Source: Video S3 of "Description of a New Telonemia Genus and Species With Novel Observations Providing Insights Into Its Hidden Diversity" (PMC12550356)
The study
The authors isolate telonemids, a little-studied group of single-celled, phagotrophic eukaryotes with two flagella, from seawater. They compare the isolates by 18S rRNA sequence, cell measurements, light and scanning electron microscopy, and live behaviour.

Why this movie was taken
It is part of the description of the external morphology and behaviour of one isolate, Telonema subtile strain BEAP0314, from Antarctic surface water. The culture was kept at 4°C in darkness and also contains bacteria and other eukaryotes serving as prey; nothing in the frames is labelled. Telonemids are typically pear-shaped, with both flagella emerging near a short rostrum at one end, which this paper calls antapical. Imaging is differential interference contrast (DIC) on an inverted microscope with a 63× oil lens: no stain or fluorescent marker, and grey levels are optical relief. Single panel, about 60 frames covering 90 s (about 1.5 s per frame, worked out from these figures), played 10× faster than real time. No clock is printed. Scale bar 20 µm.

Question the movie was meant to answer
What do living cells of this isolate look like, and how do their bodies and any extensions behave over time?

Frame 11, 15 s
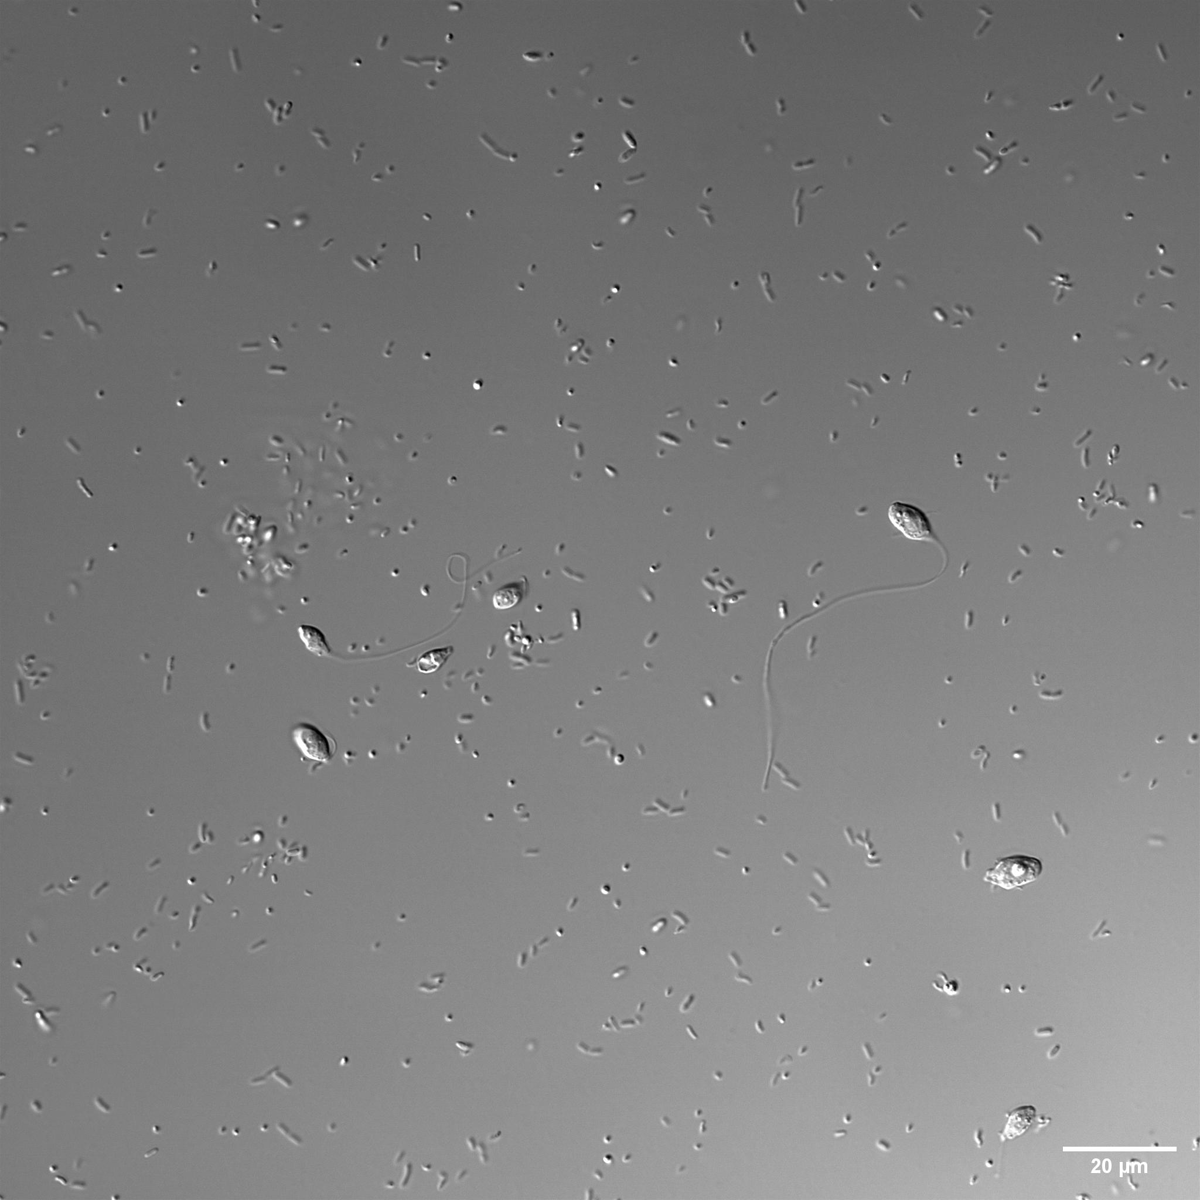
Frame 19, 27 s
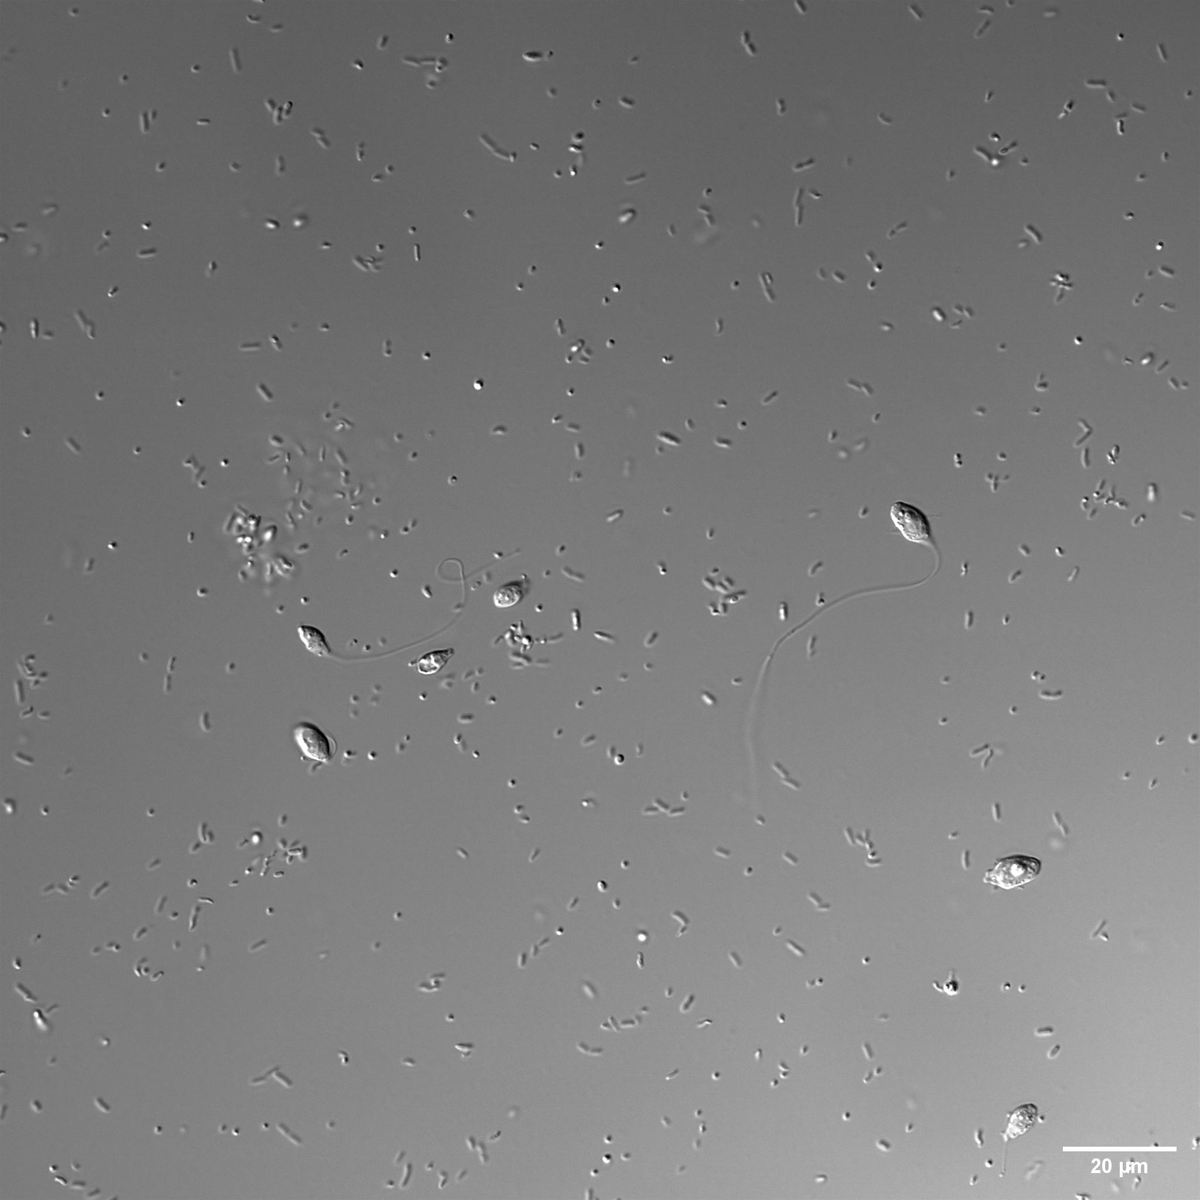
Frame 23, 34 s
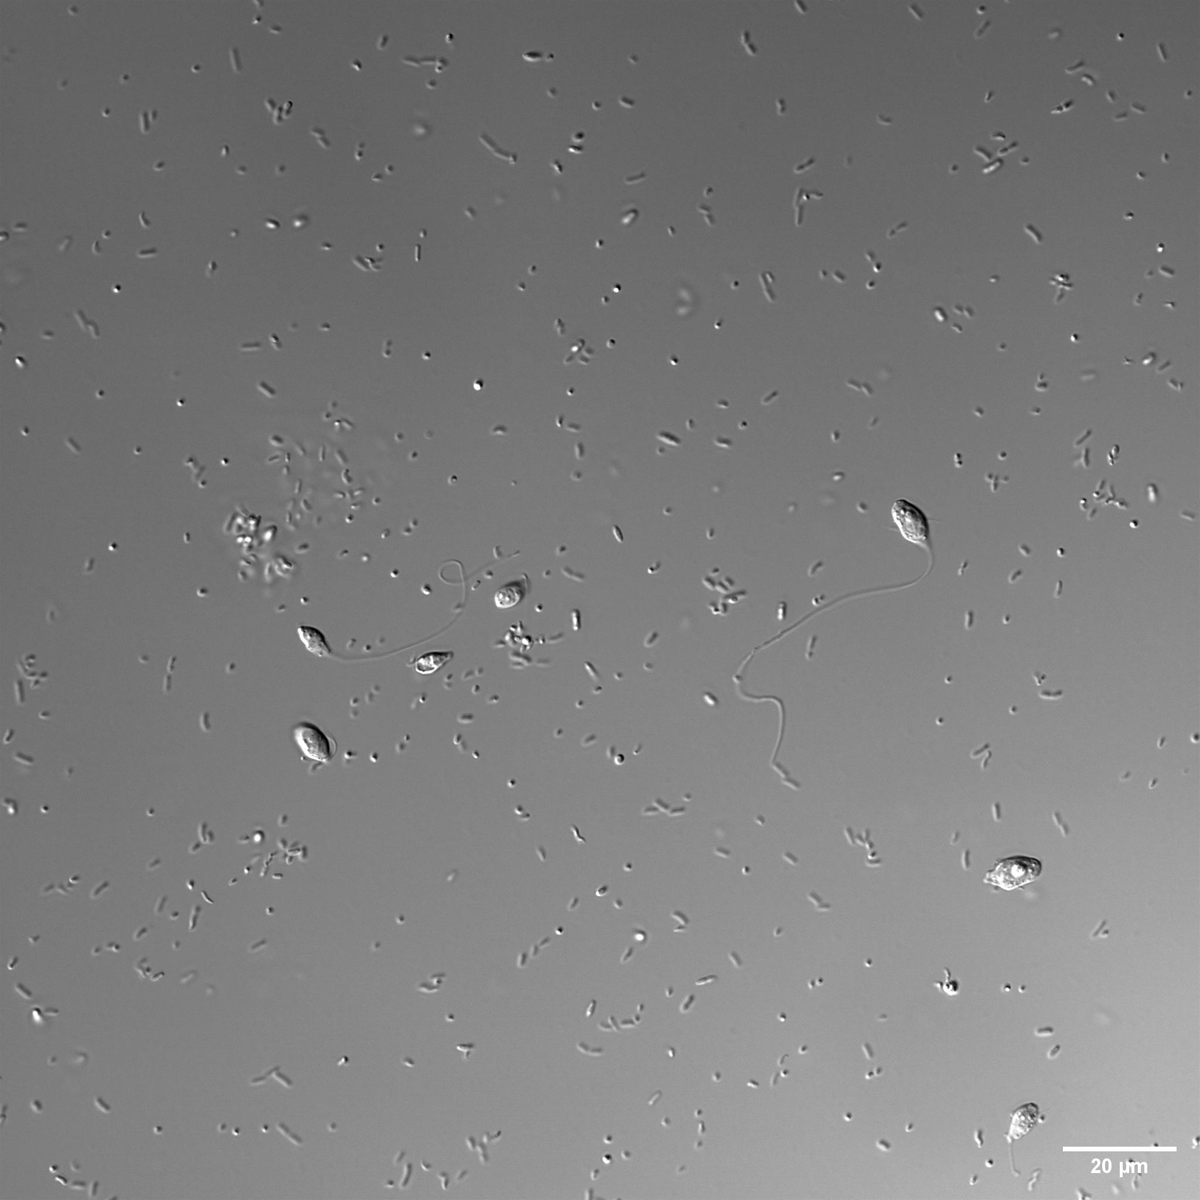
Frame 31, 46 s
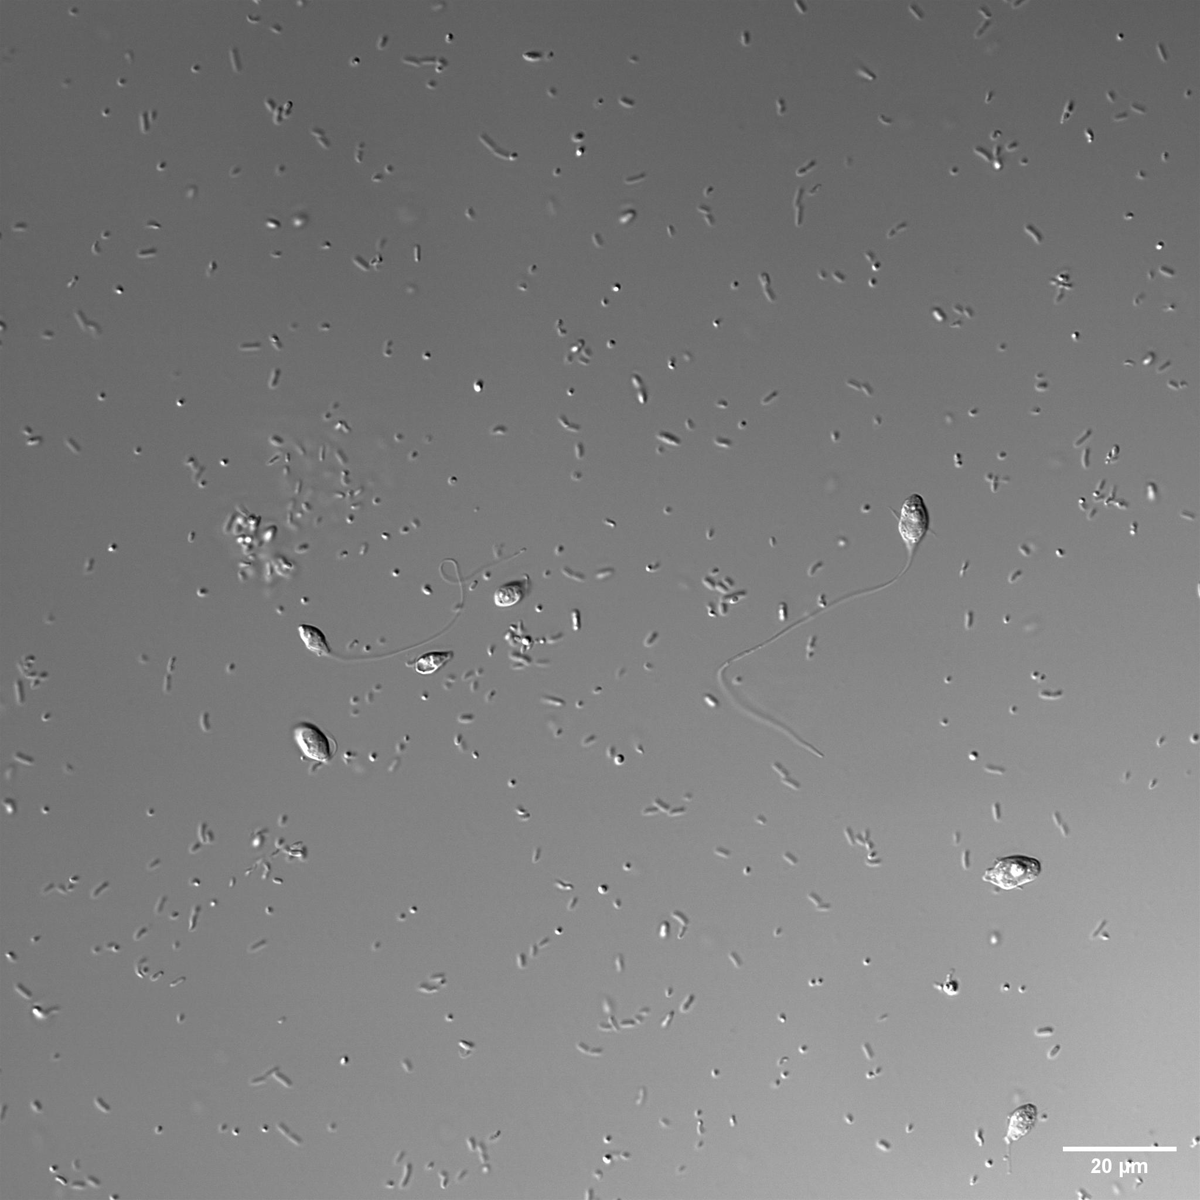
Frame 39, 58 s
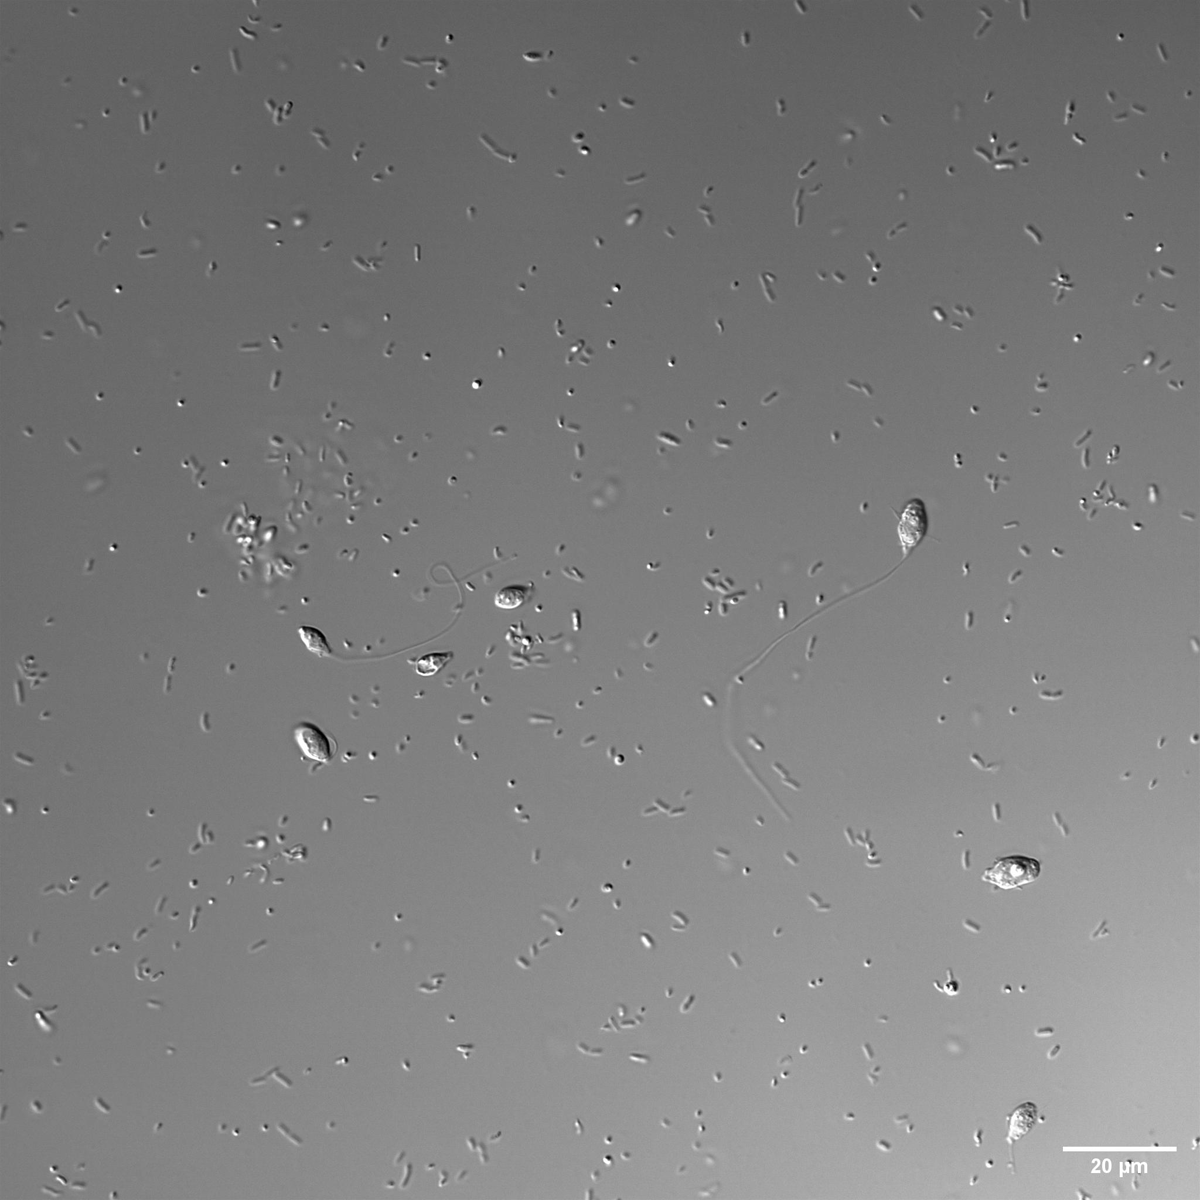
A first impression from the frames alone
Fast folding and slow reopening, repeated three times at irregular intervals. The outer part collapses into tight bends at 15-17 s, 31-34 s and 64-69 s, drawing the end back about 8-10 µm within one to a few frames, then reopens over roughly 10-20 s. Neighbouring bacteria show no shared drift and the length stays about the same. The repeated asymmetry suggests an active, locally triggered bend followed by passive elastic or viscous relaxation (inference). It does not resemble a regular flagellar beat, and the outermost part defocuses in some episodes, so bending is partly in depth.

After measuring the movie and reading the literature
One flagellate thread folds fast, reopens slowly
In one of two threads in view on an Antarctic flagellate, the outer part folded quickly three times and reopened more slowly, bending in nearly the same two regions of the thread, while the second thread kept a standing loop and did not repeat the behaviour.

The tests that would prove a self-driven thread (faster imaging, depth, dead or drug-treated threads, more cells) cannot be run here, and one check came out against generality. The movie contains a second long thread, on another cell; it holds a standing loop and does not show the fold-and-reopen cycle. Everything below is therefore three folds in one cell, one of two threads.

Telonema subtile carries, besides two short flagella, a thin thread many times their length. In the main cell its outer part folds quickly three times, pulling the tip back 8.4 µm within one 1.5 s interval, then 11.4 and 11.1 µm in 4.6 s. Reopening is about two to four times slower. The asymmetry survives dropping any one fold, and image drift is at most a pixel. The first reader's observation is confirmed for this thread.

The thread does not grow or shrink: its total length stays near 65 µm while the turning cell feeds the inner part outward. The folds use the same regions each time, an inner bend about 43-46 µm from the cell and an opposite bend about 51-54 µm out, though the outer bend is weak in the first fold. Because the thread slid about 12 µm over the glass between episodes, a surface obstacle cannot set these positions. They are not rigid hinges: during reopening the inner bend creeps towards the cell in all three windows measured.

The explanation is only partly supported. Bending generated within the thread is the best reading, chiefly because the third fold happens with the cell nearly still and no thread being fed out. Compression may help the second fold. Flow is mostly unlikely, but particles moved faster than usual in one interval of the second fold. Bacteria lay in the crook of the third fold, and the second thread's loop flattened beside a bacterium and was open again about 5 s later, so contact deserves more weight than I first gave it. Simple passive recoil is not supported: all three reopenings are delayed and speed up late.

The source paper already reports that the thread undulates actively, citing this movie, and compares it with the haptonema; its Fig. 4p appears to show the second thread. It gives no timing or bend positions in what I read. Haptonemata show the same fast-slow asymmetry in milliseconds. What remains new is a slow case of a known kind, described for one thread.

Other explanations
1. Compression as the turning cell feeds thread outward: inner length falls about 12 µm over f11-36 and E2 coincides with rotation, but only 1.9 µm is fed during the E2 fold, 0.4 in E1 and 0.2 in E3. May help E2; about 15%.
2. Bacteria or flow: moving particles near the thread step 0.95-1.5 µm per frame in 6 of 7 fold intervals against a 1.25 µm overall median, but 2.35 µm in one E2 interval (f23-24), so flow is not excluded there. Bacteria sit in the crook of E3. In thread 2 a loop collapse occurs beside a bacterium, which strengthens the bacterial-contact rival; about 15%.
3. Aliased beat: shapes change smoothly and plateaus last up to 15 s, but motion within 1.5 s is invisible, especially E1; about 10%. The drift of the inner bend during reopening means slow travelling bends are not excluded.
4. Tip contact: tip beside a stuck bacterium before E2 and E3, not E1; contact at f57-60 without a fold. Weak.
5. Tracing, focus or drift artefact: below 5%; folds are plain in raw frames.

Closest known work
Nearest for the thread: PMC12550356 (source, passages read): same movie, 'undulates actively'. Left as new: timing asymmetry, constant length, recurring bend regions, and that the two threads differ.
Nearest for the motion: PMC6398456 (passages read): haptonema coils in 5-10 ms on tapping, uncoils in about 480 ms, bending begins in the distal half. Same: fast bending, slower recovery, outer half. Differs: hundreds of times faster, helical, stimulus-evoked, known microtubules.
PMC8924772 (passages read): T. papanine posterior pseudopodium 2.2-10.7 µm for attachment; no folding in the passages read.
PMC8960877 (passages read): animal-cell filopodia twist and buckle helically. Same: bending thin extensions; no fixed bend sites in the passages read.

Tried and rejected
Growth of the outer thread: rejected, total length constant. Fixed hinges: narrowed, the inner bend drifts towards the cell in 3 of 3 windows. Thread 2 as a replicate: failed. It is about 58 µm long on a hand-drawn path and holds a loop about 36-46 µm from the rostrum (loop top to crossing); the loop remains through f56, flattens between f56 and f57 beside a bacterium and is open again at f60, with no slow reopening. Automatic loop area and motion energy were too noisy, because of gaps in the thread outline and bacteria, and were not used. Rhythm: autocorrelation peak 0.33 near 20 frames; three events cannot establish a period or irregularity. Videos S1-S2: other species at 230×. Literature searches found nothing closer.

